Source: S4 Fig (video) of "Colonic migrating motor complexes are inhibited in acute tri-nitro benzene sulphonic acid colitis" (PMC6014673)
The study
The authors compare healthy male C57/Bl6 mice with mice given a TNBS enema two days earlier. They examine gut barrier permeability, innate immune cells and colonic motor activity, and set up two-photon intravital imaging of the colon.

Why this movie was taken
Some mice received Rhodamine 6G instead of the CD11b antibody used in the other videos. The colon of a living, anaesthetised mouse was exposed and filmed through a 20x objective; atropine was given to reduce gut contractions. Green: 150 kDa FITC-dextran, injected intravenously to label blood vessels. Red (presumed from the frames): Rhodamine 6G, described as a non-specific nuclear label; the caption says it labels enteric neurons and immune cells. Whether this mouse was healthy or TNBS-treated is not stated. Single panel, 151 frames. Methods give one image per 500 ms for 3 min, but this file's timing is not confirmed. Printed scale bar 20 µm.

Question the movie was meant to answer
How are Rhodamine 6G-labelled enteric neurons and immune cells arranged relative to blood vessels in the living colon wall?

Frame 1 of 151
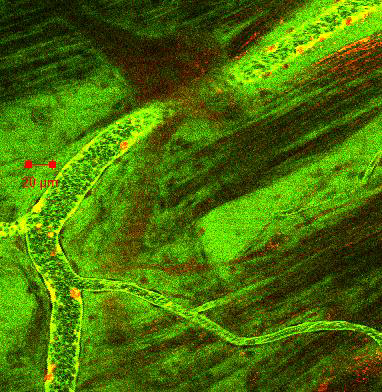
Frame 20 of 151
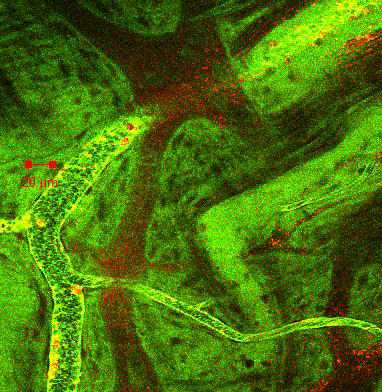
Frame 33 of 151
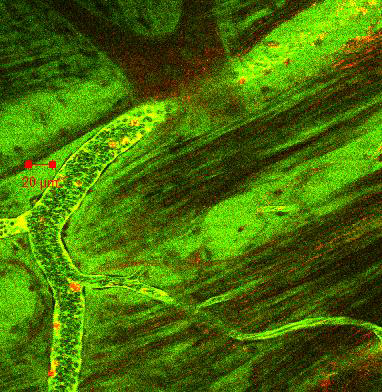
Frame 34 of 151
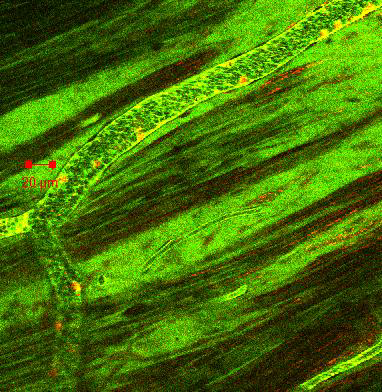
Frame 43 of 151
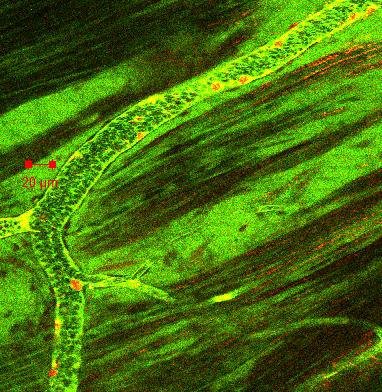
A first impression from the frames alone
Bright masses form and clear repeatedly at the same confluence, not just once. The mass shed between frames 134 and 135 is one of several. Material bright for both Rhodamine and dextran lies at or just beyond this mouth in frames 48–52, 67–69, 82–91 and 125–133, and is small or absent in frames 56, 73, 77 and 139. Early on, a similar patch sits farther along the same wall (frames 5–9), enlarging while shifting only about 5 µm. Repeated build-up and loss at one site suggests a local cause. Rhodamine 6G is known to label platelets as well as leukocytes, so cycles of small platelet-rich aggregates that embolise are possible. Trapped dextran-rich plasma that swells and clears with changes in tributary inflow would look similar, and some absences may reflect depth.

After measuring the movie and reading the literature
Bright wall clumps repeatedly form and clear
In one small vein of one living mouse colon, bright clumps built up and cleared four times just past a side-branch, usually with a white blood cell stuck nearby; they resemble tiny platelet clots, but no platelet stain was used to prove it.

Two tests this claim needs cannot be run here: there is no platelet marker, and no Rhodamine-labelled control movie. What follows is one vessel in one mouse.

A venule receives a small side branch at its bend. The first reader proposed that bright material builds up and clears repeatedly just past that mouth. It does: four build-ups pass a common threshold, ending near frames 32, 55, 94 and 134, and all four clear. The reader missed the largest, at 24-30. Only one of the four shows growth over about a dozen frames, with a dip, then loss in a single frame; two slide downstream first.

The gut moves in depth, so focus was the obvious worry. Frames matched on surrounding texture can hold a large mass or none, and depth does not predict the signal, although brightness of the wall correlates weakly with it.

What the material is remains inferred. The masses look yellow, as cell-free plasma does. At equal green brightness they carry more Rhodamine than tributary plasma in all four episodes, with few windows in one. But comparing brightest windows gives a significant excess in only two of five periods, and one period is less red than plasma. An early downstream mass is close to plasma in its middle bin. They are much less red than adherent leukocytes, and two moved as units. I favour platelet-rich or mixed aggregates at about 0.55; a plasma pocket is a serious rival, and could account for some episodes.

The local cause is untested. A leukocyte-like cell adheres nearby in three of four episodes, and masses lie beside or downstream of it. Yet it also sits there through frames 98-118 with little accumulation, and similar masses appear at two other wall sites, so "one site" is too strong.

The source passages and Fig 4 use this movie only for nerves near vessels. The two other movies lack Rhodamine. The nearest paper I opened, PMC6828708, gave cremaster venules the same 150 kDa FITC-dextran, illuminated them, and saw platelets aggregate downstream of adherent neutrophils. Dye and light could do the same here. What is left as new is small: the colon, a branch mouth, no deliberate injury, and repeated clearance without occlusion. Platelet antibody, lower laser power and a far-red plasma tracer would decide it.

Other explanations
1. Cell-free, dextran-rich plasma pocket at the mouth (about 0.27). For: yellow like the permanent plasma wedge; clipped green; slow side-branch flow suggested by round, unstreaked red cells; no significant brightest-window excess in 3 of 5 periods; the 6-9 mass near plasma. Against: red excess at matched green in 4 of 4 episodes; green below plasma in 10 of 11 frames in both 85-95 and 124-134; sliding as a unit. It may dominate some episodes and not others. Tributary inflow was not measured.
2. Leukocytes rolling, flattening or clustering (about 0.15). For: many Rhodamine-bright cells roll along both walls, and one touches the mass in frames 126-129. Against: they are redder than green, compact and usually faster; the masses are larger, irregular and less red.
3. Focus or depth (about 0.02): depth-matched frames with and without the mass, R2 below zero; weak correlation with wall green (r 0.26-0.34) means depth still modulates apparent size.
4. Label text, drift, repeated frames (below 0.01): masked, corrected, none found.
Cause, whichever material it is: branch flow, adherent leukocyte, colitis and dye/light injury are all untested. Two other wall sites with masses speak against the mouth as the only cause.

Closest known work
PMC6828708 (opened, keyword passages), the nearest: mouse cremaster venules given 150 kDa FITC-dextran and continuous 488 nm light; platelets preferentially aggregate downstream of adherent or recently detached neutrophils, and the aggregates merge to occlusion. Same: tracer, venule, leukocyte-adjacent site. Different: muscle, deliberate injury, stained platelets, progressive occlusion. Left as new: colon, no deliberate injury, a side-branch mouth, and four build-up and clearance cycles without occlusion, in one vessel and without platelet identity.
PMC1550823 (opened, passages): Rhodamine 6G used for leukocytes in vivo and for platelets stained ex vivo, adhering in rat liver venules in sepsis; no cycling aggregates in the passages read.
PMC10771506 (abstract only): clots grow, deform and embolise after vascular injury.
PMC8929553 (abstract only): two-photon photothrombosis with rose bengal in cortex, aimed at occlusion.

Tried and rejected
Depth as cause: texture-matched prediction failed. Brightest-window comparison with plasma: positive in only 2 of 5 periods, so it does not by itself support red enrichment in all episodes; the matched-green comparison was added afterwards. Strict periodicity: rejected, four unequal episodes and unknown frame interval. "Slow growth, abrupt loss" as a general rule: rejected, clear in 1 of 4. Strict localisation to the mouth: rejected, two other wall sites. Adherent leukocyte as sufficient cause: rejected by frames 98-118. Dye-matched control in other movies: impossible.

